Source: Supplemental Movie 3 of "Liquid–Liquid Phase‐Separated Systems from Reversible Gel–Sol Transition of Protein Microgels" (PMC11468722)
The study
No cells or animals are filmed. The authors make rod-shaped gelatin microgels ("microrods", 10% w/w gelatin, physically crosslinked by cooling) in a microfluidic device, move them from oil into water, mix them with a solution of the crowding polymer poly(ethylene glycol) (PEG, molecular weight 300,000; final 5.4% w/w), and test what heating does to them.

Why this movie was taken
It is one of three movies of physically crosslinked microrods in PEG solution, filmed on a microscope in a homemade thermostatic chamber at 37 °C. This one follows material from two microrods that had already been heated; the others follow one microrod and several microrods. Single panel, greyscale optical microscopy, no fluorescent marker; gelatin-rich material is seen by its outline against the surrounding PEG solution. No clock or scale bar is visible in the frames supplied, and the frame interval is not stated. Many frames are repeats (about 409 distinct of 1636).

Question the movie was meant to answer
How does the gelatin material from two neighbouring microrods behave in warm PEG solution, and does its shape or outline change over time?

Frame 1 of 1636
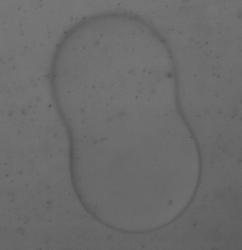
Gelatin from two former microrods is now one continuous body with two lobes: a single outline runs around both rounded ends and a broad waist, and no boundary crosses between them. The rods have therefore already joined, before this movie begins.

Gelatin is denatured collagen. On cooling, its chains wind locally into collagen-like triple helices, and these hydrogen-bonded junctions hold a physical gel together. In other work, gels of mammalian gelatin melt at about 29–35 °C [PMC11354070], so at 37 °C the chains should be mostly free coils and the rods should turn liquid. In plain water such a liquid would disperse. Concentrated PEG competes for water and excludes gelatin, so the gelatin probably persists as a separate water-rich phase, much like a biomolecular condensate. The sharp outline against the PEG solution fits two phases that do not mix.

Rounded ends alone prove little, because the straight rods in the companion movies already have them. The loss of straight rod sides, with each half swollen into a rounded lobe, suggests that interfacial tension has already reshaped the material. The inward-curving waist is the last trace of two bodies. If the gelatin is liquid, tension should drive flow into the waist and round the body up, slowed by viscosity. If helices still hold a network, the peanut shape should persist. One frame cannot decide between these.

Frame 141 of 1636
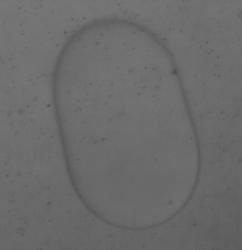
The joined gelatin body is flowing like a viscous liquid, which answers the question left open in the first note: a network strong enough to hold shape would have kept the peanut form. Gelatin fills the waist until its inward curves are gone, leaving a capsule with nearly straight sides, while the two ends draw slightly toward each other. Widening in the middle with shortening at the ends points to gelatin being redistributed rather than to swelling of the whole body.

Interfacial tension is the likely driver. Pressure inside should be higher beneath the strongly curved ends than at the waist, pushing gelatin inward and reducing the area facing PEG. For this, most triple-helix junctions must have melted or become too short-lived to resist, though some leftover links could still add viscosity. The outline stays distinct throughout, so PEG still keeps the gelatin as a separate phase.

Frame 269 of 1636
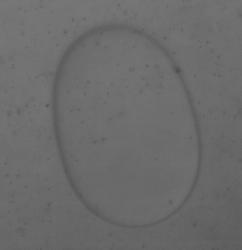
The merged gelatin keeps relaxing toward a rounder droplet, turning from a straight-sided capsule into a smooth oval. Both long flanks now bow outward while the ends draw together, one end moving in nearly three times as far as the other. The change is gradual, with no jump or recoil, as expected of a viscous liquid with no remembered rod or peanut shape.

With the inward curves gone, interfacial tension probably now works on the remaining difference between the tightly curved ends and the flatter flanks. Higher pressure beneath the ends would push gelatin sideways, and this drive should weaken as curvature evens out. Spreading over the chamber floor could also widen the body, but would not by itself shorten it.

A dark particle sits on the boundary beside one flank and moves outward. Fainter specks seen within the outline near it move the same way, so the particle need not be attached to the interface; it may ride a shared outward flow. The unequal ends could reflect uneven drag against a surface, or slight drift. The body is still clearly elongated, so relaxation is incomplete.

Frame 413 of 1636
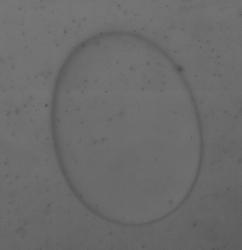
The gelatin droplet is still rounding up, going from an elongated oval to one about a third longer than broad. Its long axis shortens by about a twentieth while its breadth grows by a few percent, so its projected area falls only by about 1.5%. Gelatin is mainly being redistributed, with little room for swelling or for much dissolution into the PEG. Volume cannot be read from the outline: a liquid thickening toward a sphere at constant volume would also lose a little projected area.

The shortening is steady and uneven: one end draws in several times further than the other. The specks help here. Some hold still, so they probably lie on a chamber surface or in the optics. Others seen within the outline fan outward, and those near the retreating end move toward it as it draws in. Gelatin leaving that end should flow the opposite way, so these specks are probably in PEG above or below the droplet, perhaps squeezed aside as the droplet thickens. The dark flank particle shares this outward motion.

Interfacial tension opposed by viscosity remains the simplest explanation. The uneven ends still fit local drag or slight drift. The droplet remains oval, so any arrest by residual helices cannot yet be judged.

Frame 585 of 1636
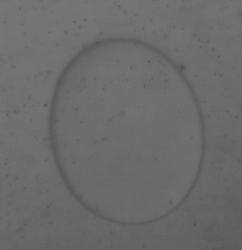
The gelatin droplet is still flowing toward a round shape, with no sign yet of a network stopping it. It goes from about a third longer than broad to a little under a quarter. The long axis loses about 4–5% while the breadth gains about 3%. That is slightly less shortening than in the shorter previous interval, as expected if interfacial tension drives the flow and its push fades as curvature evens out.

Nearly all the shortening comes from one end, while the opposite end moves in only slightly. Some specks across the field hold their places, making stage drift a poor explanation. A freely suspended, symmetrical droplet would draw in both ends, so one end may be held by contact with a surface, the droplet may be drifting slowly as it relaxes, or its two halves may differ in thickness.

Many specks in the PEG beside both flanks move away from the droplet, a sign that its widening pushes the surrounding solution aside. Specks seen within the outline keep fanning outward too, even toward the retreating end, which fits PEG being squeezed from above or below the gelatin. The distinct boundary shows the phases remain separate.

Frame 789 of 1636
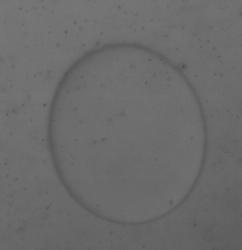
The gelatin droplet continues to round up, but more slowly: it goes from a little under a quarter longer than broad to about a sixth. The long axis shortens by about 3–4% and the breadth grows by about 3%, over a longer interval than the last. The excess elongation is still disappearing at a similar fractional rate, as expected for a viscous liquid whose interfacial tension loses leverage as curvature evens out. A surviving helix network would probably make that fraction fall too, so there is still no evidence of arrest.

The same end does nearly all the retreating, while the opposite end barely moves. Specks that sat on the retreating edge and held still are now left outside in the PEG, supporting the view that they lie on a surface or in the optics rather than in the gelatin.

The dark flank particle moves slightly outward while the boundary next to it does not follow, so it now lies clear of the outline. Gelatin should not release an embedded particle this way. The particle was probably in PEG above or below the curved edge, or it has come off the interface.

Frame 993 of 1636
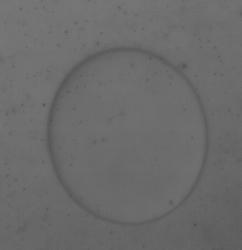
The gelatin droplet is close to round but still relaxing, going from about a sixth longer than broad to roughly a ninth. The long axis loses about 2% and the breadth gains about 2%, leaving projected area nearly unchanged. The excess elongation again shrinks by just under a third, much as in the equally long previous interval, so the slowing still fits interfacial tension fading against a steady viscosity. Helices re-forming or surviving as a load-bearing network would probably cut that fraction, and the frames show no sign of it.

Retreat remains one-sided: the interface draws in at the moving end, meeting specks that drift slowly outward toward it, while the opposite end does not draw in. The droplet's centre therefore keeps shifting away from the retreating end, whereas both flanks advance similarly. Local adhesion, slow droplet drift or unequal thickness of the two halves could explain this. The dark flank particle barely moves now. It lies outside the outline, so it reports the surrounding PEG, where flow also seems to be slowing as the droplet nears a round shape.

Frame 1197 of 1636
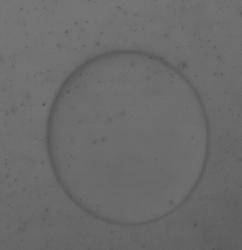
The gelatin droplet is still creeping toward a circular outline, from roughly a ninth longer than broad to about a twelfth. The long axis shortens by about 1.5% and the breadth grows by a little over 1%, so its projected area stays essentially constant and neither net dissolution nor swelling is evident, although thickness cannot be seen.

The excess elongation falls by about a quarter, slightly less than over the previous equally long interval. The loss is not slowing in every direction, however. The part of the elongation oblique to the image frame again shrinks by just over a third, as it did in the two intervals before, while the part along one fixed image axis lags. Residual helices throughout the gelatin should slow both parts alike. Slightly uneven image scaling would leave such a fixed remainder, and so might a surface holding the droplet along that direction. Fading interfacial tension against steady viscosity still suffices for the flow itself.

Retreat remains confined to one end, while the opposite end holds its place, leaving local adhesion, slow drift or unequal thickness unresolved. The boundary remains continuous, so gelatin and PEG are still separate phases.

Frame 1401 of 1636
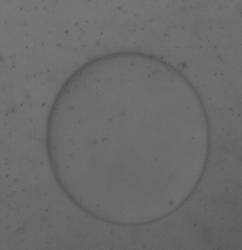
The gelatin droplet is still rounding up, though by little. It remains a single, slightly oval body, about 6–7% longer than broad. The long axis shortens by just under 1%, almost entirely at the same end, and the breadth grows by about the same. Stationary specks near that end show the field is not shifting, so the small retreat is probably real, though it is less than the thickness of the boundary.

The excess elongation falls by a little under a quarter, a smaller fraction than before, but again the slowing lies along one fixed direction: the oblique part of the elongation still shrinks by over a third. This speaks against a network of surviving helices, which should resist change in every direction. Slightly uneven image scaling, which makes a circle look oval, is the simplest reason for a remainder fixed to the frame, though a surface contact holding part of the edge is not excluded. Size and outline stay essentially constant, so gelatin and PEG still coexist without visible dissolution.

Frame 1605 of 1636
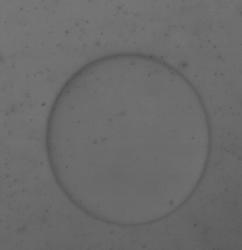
The gelatin droplet is still rounding up very slowly, so it has not arrested. The long axis shortens by a little over half a percent and the breadth grows by about the same, leaving it roughly 5% longer than broad. The same end draws in gradually past stationary specks, and the opposite end shows no clear movement.

The excess elongation falls by about a fifth. What is left lies almost wholly along the fixed direction that has lagged before, while the oblique part again shrinks by more than a third. Much of the remaining ovalness may therefore be image scaling rather than gelatin that has stopped flowing, although changes smaller than the boundary's thickness cannot exclude mild resistance from a held edge. Interfacial tension working with very little curvature difference, against viscosity, is still enough. The one-sided retreat keeps local surface contact, slow drift or unequal thickness possible.

From peanut to near-circle, the joined gelatin has behaved as one viscous liquid. PEG probably keeps it separate by excluding gelatin chains, as the continuous boundary suggests; the projected area no longer changes, so no loss of gelatin is evident.

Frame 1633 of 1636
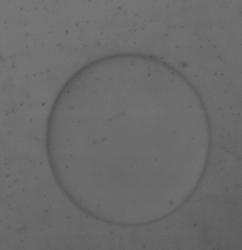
The gelatin droplet does not visibly change over this short final interval: its outline, its slight remaining elongation of about 5–6% and the specks around it all stay in place. This does not show that rounding has stopped. At the previous pace, so brief a stretch would move the retreating end by only about a tenth of a percent of the droplet's length, far less than the thickness of the boundary. Very slow flow driven by interfacial tension and true arrest by surface contact or leftover helices would therefore look the same here.

The movie ends with one continuous, nearly round gelatin body still distinct from the PEG solution. It shows joined gelatin losing its peanut shape as a viscous liquid would, without visible dissolution. It does not show the rods first meeting, nor whether the last slight ovalness would disappear.

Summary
Gelatin from two heated microrods behaves here as one viscous liquid, separate from the PEG solution. Gelatin gels are held by triple-helix junctions, which in mammalian gelatin melt at about 29–35 °C [PMC11354070], below the 37 °C used here. PEG probably excludes the freed chains, so they stay together as a gelatin-rich phase. Interfacial tension then probably drives flow from strongly curved regions to flatter ones, slowed by viscosity.

At frame 1 the two bodies are already one peanut with a single outline. By frame 141 gelatin fills the waist, leaving a capsule, and by frame 269 both flanks bow outward. Elongation then falls from about a third longer than broad (413) to about a sixth (789), 6–7% (1401) and roughly 5% (1633). Projected area falls by about 8% over the movie, mostly during the fast reshaping, and is constant from about frame 1200. That fits a liquid thickening as it rounds better than steady dissolution, though thickness is not seen. Real times cannot be given, because the frame interval is unstated.

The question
This movie answers the question partly. Its outline does change: the joined gelatin loses its peanut shape and becomes one nearly round droplet. Frames 1 and 141 show the waist filling, frames 269 to 993 show most of the rounding, and frames 1197 to 1633 show slow final relaxation. This fits a liquid, with no visible recoil or dispersal.

The movie does not show two separate rods touching or fusing, since they are already joined at frame 1. The companion movies supply that step: straight rods keep their shape for a while, then round up, and overlapping rods merge into one droplet. This movie has no PEG-free or cooler comparison, so the roles of PEG and heat are inferred. Whether the last slight ovalness is real is unresolved.

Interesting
1. Rounding is close to exponential from frame 413 once a fixed ovalness of about 3% along one image axis is allowed for: the remaining deformation then halves about every 320–350 frames. Without that allowance, the halving time appears to lengthen from about 340 to over 600 frames. The oblique part of the elongation decays toward zero, so the leftover is probably image scaling, or less likely a held edge, rather than helix network. A constant rate fits constant viscosity and interfacial tension. Confidence is moderate. Timed recordings of different droplet sizes, with a calibrated scale and rheology, would test it.

2. After frame 413 one end does nearly all the retreating, and the droplet's centre shifts more slowly as rounding slows. The other end first draws in, then stays, and perhaps edges outward by about half a percent of the droplet's length, so it is not simply pinned. Drift that fades, partial contact with a surface, or one half being thicker than the other could each explain this. Confidence is low. Side-view imaging, or chambers coated against gelatin adhesion, would test it.

3. Specks seen within the outline fan outward, even toward the retreating end, and specks in the PEG beside both flanks move away from the droplet. The dark flank particle crosses from just inside the outline (frame 1) to clearly outside it (789 onward). Gelatin rounding up should flow inward from its ends, so these specks probably trace PEG squeezed from above or below the droplet as it thickens or settles. Other specks never move and must lie on a surface or in the optics. Confidence is moderate for the outward motion and low for its cause. Tracer beads and confocal imaging of labelled gelatin would test it.

